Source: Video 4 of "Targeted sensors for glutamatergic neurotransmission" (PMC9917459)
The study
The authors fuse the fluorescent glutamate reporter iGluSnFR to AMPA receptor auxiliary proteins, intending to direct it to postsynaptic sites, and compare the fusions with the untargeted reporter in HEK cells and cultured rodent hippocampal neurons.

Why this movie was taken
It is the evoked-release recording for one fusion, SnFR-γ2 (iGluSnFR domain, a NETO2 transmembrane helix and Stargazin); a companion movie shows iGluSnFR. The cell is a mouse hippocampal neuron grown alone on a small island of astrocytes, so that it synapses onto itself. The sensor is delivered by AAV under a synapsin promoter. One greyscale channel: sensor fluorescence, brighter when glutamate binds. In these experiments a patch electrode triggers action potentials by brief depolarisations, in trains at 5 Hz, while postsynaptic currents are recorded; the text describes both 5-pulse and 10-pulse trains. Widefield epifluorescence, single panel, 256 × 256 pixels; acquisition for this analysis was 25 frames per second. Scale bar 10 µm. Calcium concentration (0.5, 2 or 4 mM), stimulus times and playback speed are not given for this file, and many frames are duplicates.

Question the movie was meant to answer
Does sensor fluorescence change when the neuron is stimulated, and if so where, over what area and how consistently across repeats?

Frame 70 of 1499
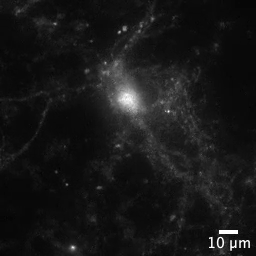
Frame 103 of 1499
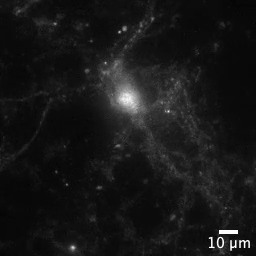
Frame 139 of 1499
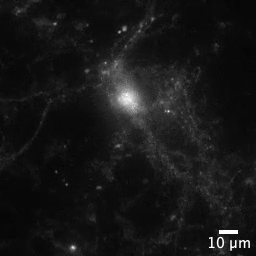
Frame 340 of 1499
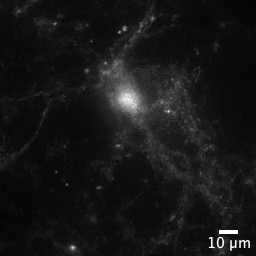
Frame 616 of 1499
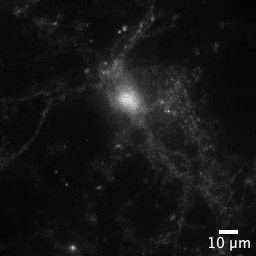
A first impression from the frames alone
The strongest glutamate responses fall beside the bright SnFR-γ2 puncta, on dimmer sites. A postsynaptically targeted sensor would be expected to make its brightest clusters the sites of release. My measurements show the opposite in several places. The largest rise near the paired puncta lies about 3 µm to the side on a dimmer spot, modest meshwork spots reach 20-34% in single frames, and the bright isolated puncta off the upper dendrite stay flat. The mismatch is measured. Its cause is inference: bright puncta may be internal sensor, debris, postsynaptic clusters without an active bouton, or clusters whose high resting fluorescence dilutes the fractional change.

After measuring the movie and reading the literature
Sensor spot brightness does not predict glutamate response
In this one neuron, the glutamate signal during firing recurs at small spots, and how bright a sensor cluster is at rest says nothing detectable about how strongly it responds; one very bright pair responds less than a dimmer neighbour about 3 µm away, but that is not a general rule.

What cannot be tested comes first. No surface label, glutamate puff or synaptic stain exists for this cell, so the cause of any mismatch between sensor and response is inference. One direct test came out against the title: strong response sites are not beside brighter puncta more often than matched silent spots (10 of 20 against 38%; 43 of 79 against 51%).

The responses themselves are real. Across ten trains, small spots brighten repeatedly; maps from odd and even trains agree, stimulus-locked motion is below 0.02 pixel, and gaps between trains give no such map.

The first reader's chief example holds. The largest response outside the soma lies about 3 µm from the bright pair, on a spot with under half its resting light. Its absolute rise is 13.2 grey levels against 8.0, and it is larger in nine of ten trains. Two isolated bright puncta are flat on average. Single-frame rises exceed the quoted 20-34%.

The generalisation fails. Of 79 response sites, 32 lie within two pixels of a catalogued punctum, against about a tenth of random points; the other 47 do not. Fine-scale sensor and response maps correlate best at zero offset (r=0.33). Over 166 puncta, brightness and response are unrelated (rho 0.00, interval -0.16 to 0.16), and the brightest twenty respond as often as the rest (4 of 20 against 29 of 146). The relation is absent, not reversed.

The untargeted sensor in Video 3 shows the same lack of ranking (rho 0.02, n=131). There, response sites do have a brighter neighbour more often than controls (62 of 150 against 31%), so the pattern is not a failure of targeting. That makes two cells, one per sensor; the spontaneous movies gave too few events.

A mixture is likeliest: resting light counts internal sensor and debris as well as surface sensor, and release differs among synapses. The lack of ranking inside active neighbourhoods (7 of 20 against 23 of 72) argues that debris alone is not enough. Silent synapses and internal sensor cannot be separated here.

The paper already contains the core. Figure 7A shows this field, with a box on the side spot and none on the bright or isolated pairs. Its text reports intracellular signal, weak enrichment and responsive spots at Homer. Its Figure 3 shows total and surface GFP differing. PMC10250197 uses ΔF/F on applied glutamate to judge surface trafficking. What remains is a null comparison, punctum by punctum, and a well-measured local example with an ordinary likely cause.

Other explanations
1. Variation in release alone, with bright surface clusters facing weak or silent boutons. For: silent and responding puncta intermingle in active neighbourhoods (23 of 72 dimmer, 7 of 20 brightest respond). Against: does not explain flat puncta away from responsive neurite; no marker. About 20%.

2. Pure ΔF/F dilution. For: pair ΔF/F 0.06 with ΔF 8. Against: absolute ΔF shows the same lack of ranking (rho 0.03) and is larger at the side spot. About 5%.

3. Measurement limits: 0.5 µm pixels, widefield blur, out-of-focus light, compression and under-sampled peaks flatten a real relation. For: reliability only 0.74, CI ±0.16. Against: iGluSnFR reliability is 0.97 and still rho 0.02; motion and gap controls are clean. About 12% as the main cause.

4. Clusters pre-saturated by ambient glutamate. Not tested. About 3%.

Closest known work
Nearest is the source, PMC9917459 (opened): plots this cell's responsive ROIs and states internal signal and weak synaptic enrichment. Left as new: only the punctum-by-punctum comparison with a null result in two cells.
PMC10250197 (passages): Stargazin-fragment and GPI anchors improved surface trafficking, judged by ΔF/F on applied glutamate, and postsynaptic localisation. Same principle; different construct, no punctum comparison in passages read.
PMC9129874 (passages): untargeted iGluSnFR denser at PSD95 sites by STORM; no brightness-response comparison in passages read.
Abstracts only: PMC13258988 (voltage-indicator signal includes intracellular, nonresponsive parts), PMC9576736 and PMC13753995, on release or response differing among boutons.

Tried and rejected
Rejected: motion, drift, saturation and background choice as causes of the offset; a systematic offset (zero-lag peak); 'beside a brighter punctum' as a rule (10/20 against 38%, 43/79 against 51%); 'the brightest are selectively silent' (4/20 against 29/146), which corrects my earlier emphasis; specificity to the targeted sensor (Video 3). Inconclusive: bleaching as a test for debris; spontaneous movies.

